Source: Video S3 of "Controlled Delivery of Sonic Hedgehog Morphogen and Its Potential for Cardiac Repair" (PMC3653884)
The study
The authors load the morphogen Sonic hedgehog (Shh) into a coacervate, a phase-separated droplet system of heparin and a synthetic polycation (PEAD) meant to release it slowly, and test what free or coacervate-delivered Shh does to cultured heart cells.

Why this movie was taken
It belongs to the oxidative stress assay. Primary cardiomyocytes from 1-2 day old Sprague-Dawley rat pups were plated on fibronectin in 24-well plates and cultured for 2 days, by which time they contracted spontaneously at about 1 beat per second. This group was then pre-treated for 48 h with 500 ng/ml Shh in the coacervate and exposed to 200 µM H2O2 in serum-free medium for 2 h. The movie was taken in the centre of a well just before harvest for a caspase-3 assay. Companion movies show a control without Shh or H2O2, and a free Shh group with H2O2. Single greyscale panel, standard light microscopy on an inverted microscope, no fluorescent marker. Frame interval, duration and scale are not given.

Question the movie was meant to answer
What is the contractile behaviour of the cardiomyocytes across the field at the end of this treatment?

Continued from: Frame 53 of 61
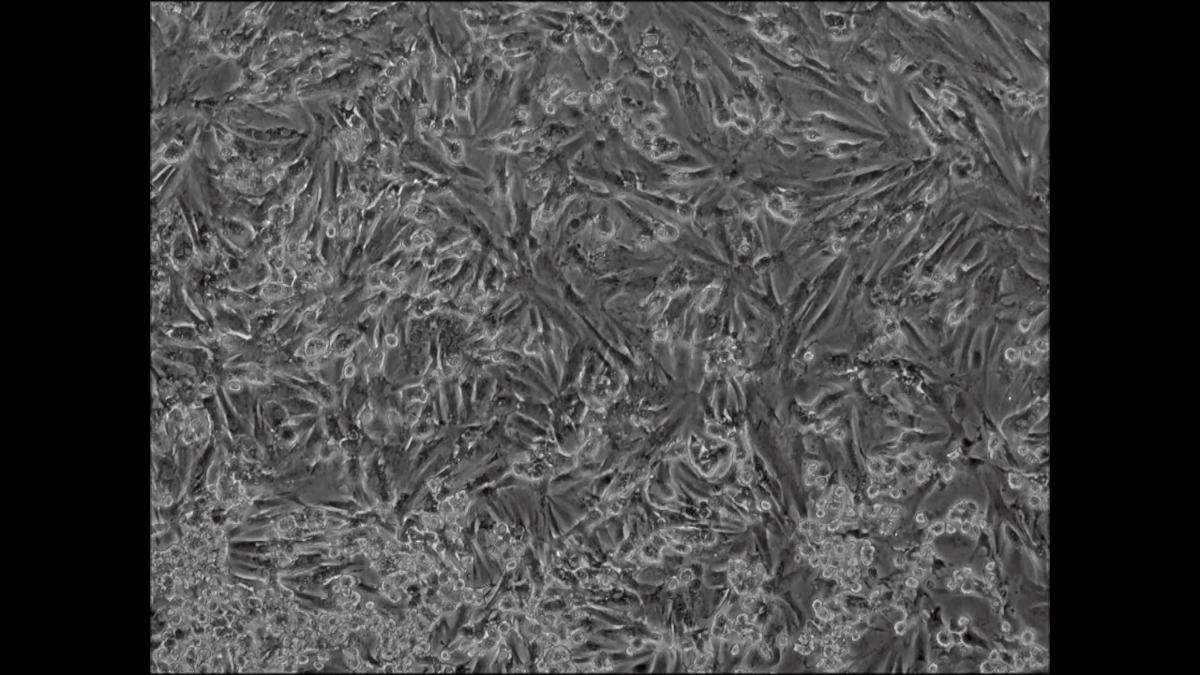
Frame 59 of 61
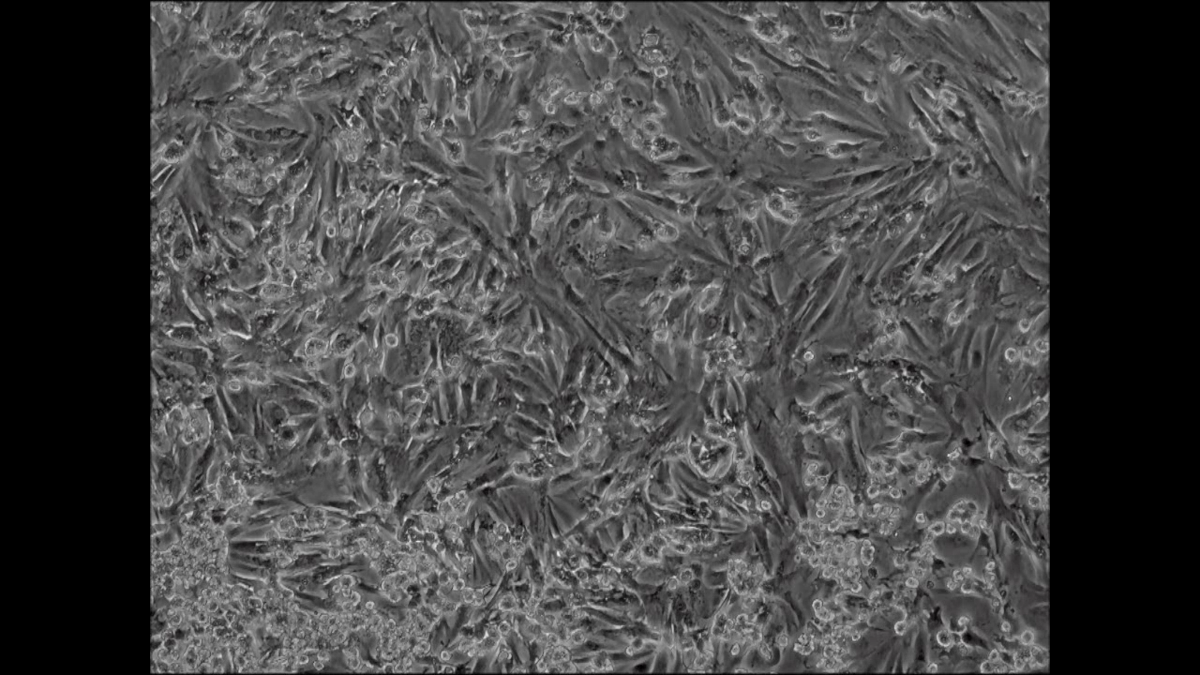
The sheet ends as it began, with scattered myocytes twitching out of step and no common beat. The fan, the cells below the granular patch, the small cells beyond the upper end of the oblique bundle and the cell past its lower end are all still active, whereas the lower-margin group has stayed at rest since its single twitch. The ends of the bundle and the outlying bundles' attachments hold their places.

Contractility has therefore survived the 2 h of peroxide in a minority of the visible sheet, but synchrony has not. Weak coupling, many competing pacemakers or spontaneous calcium release could each explain this, and the contrast cannot choose among them. Attachment is preserved in the spread regions, yet neither attachment nor twitching here shows by itself that Shh protected the cells.

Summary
Neonatal cardiomyocytes beat when pacemaking cells depolarise, gap junctions spread the excitation, and calcium released from the sarcoplasmic reticulum drives myofibril shortening against fibronectin adhesions and neighbours. From other work, peroxide can disrupt each step, and Shh may favour survival through Patched–Smoothened signalling.

Over frames 1–61, the spread cells stayed attached in bundles converging on shared foci, with rounded cells crowding the lower margin. Scattered myocytes twitched from start to end, each on its own schedule and by only a few percent of a cell width in most places. Active sites included the fan beside the central oblique bundle, cells below the granular patch, small cells beyond the bundle's upper end and a cell past its lower end. The bundle's ends and the lower-left rounded mass stayed still. Near the lower margin, on the side away from that mass, one small group made a single slow twitch: onset between frames 29 and 32, shortened through 38, mostly recovered by 44, with no repeat. No wave of detachment was seen, but the recording may be too short to show one.

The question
The cardiomyocytes are contracting, but weakly, locally and out of step. No sheet-wide beat occurs. Roughly a seventh of the field moves detectably, and the timing at different sites is no more alike than chance, whether they are close or far apart. The scattered sites tend to recur about every 8–9 frames. The picture changes only every third frame, so faster activity could be misread as this rate.

The untreated companion culture shows what a coupled sheet looks like: nearly two-thirds of its field contracts together, about once every 29 frames, and is still between beats. If that is the usual 1 beat per second, this movie lasts about two seconds. In the free Shh companion, motion covers even less of the field (about a twelfth), but some cells along its lower margin contract together about every 30 frames. Compared with the untreated culture, synchrony is lost here while contractility persists in places. One field per group, without an H2O2-only movie, cannot show whether coacervate-delivered Shh preserved beating, nor rank it against free Shh.

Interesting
1. Contractility and synchrony come apart: many myocytes still twitch, but none captures the sheet. Gap-junction failure could do this; in neonatal rat myocytes, mutant connexin 43 is reported to desynchronise calcium transients (cited in PMC3338611). Peroxide-driven afterdepolarisations are an alternative (200 µM H2O2 in rabbit myocytes, PMC3429029). The asynchrony is clear; its cause is a guess. Fast calcium imaging, dye transfer and connexin 43 staining, with electrical pacing, would separate them.

2. Two modes coexist: quick, small, recurring movements in single cells, and one slow twitch shared by two patches several cell widths apart. The slow one resembles an untreated beat in shape, so a small coupled group may have kept normal excitation, whereas the quick movements may be calcium waves inside individual cells. Confidence is moderate for the two modes and low for their mechanisms. Higher frame rates with calcium and voltage dyes would test this.

3. Rounded cells are concentrated along the lower margin, densest at the lower left, where almost nothing moves. This could reflect uneven peroxide injury, or uneven plating or debris. The pattern is clear, but its cause is not. Imaging the same field before and after H2O2, with annexin V and a cleaved caspase-3 reporter, would separate these.

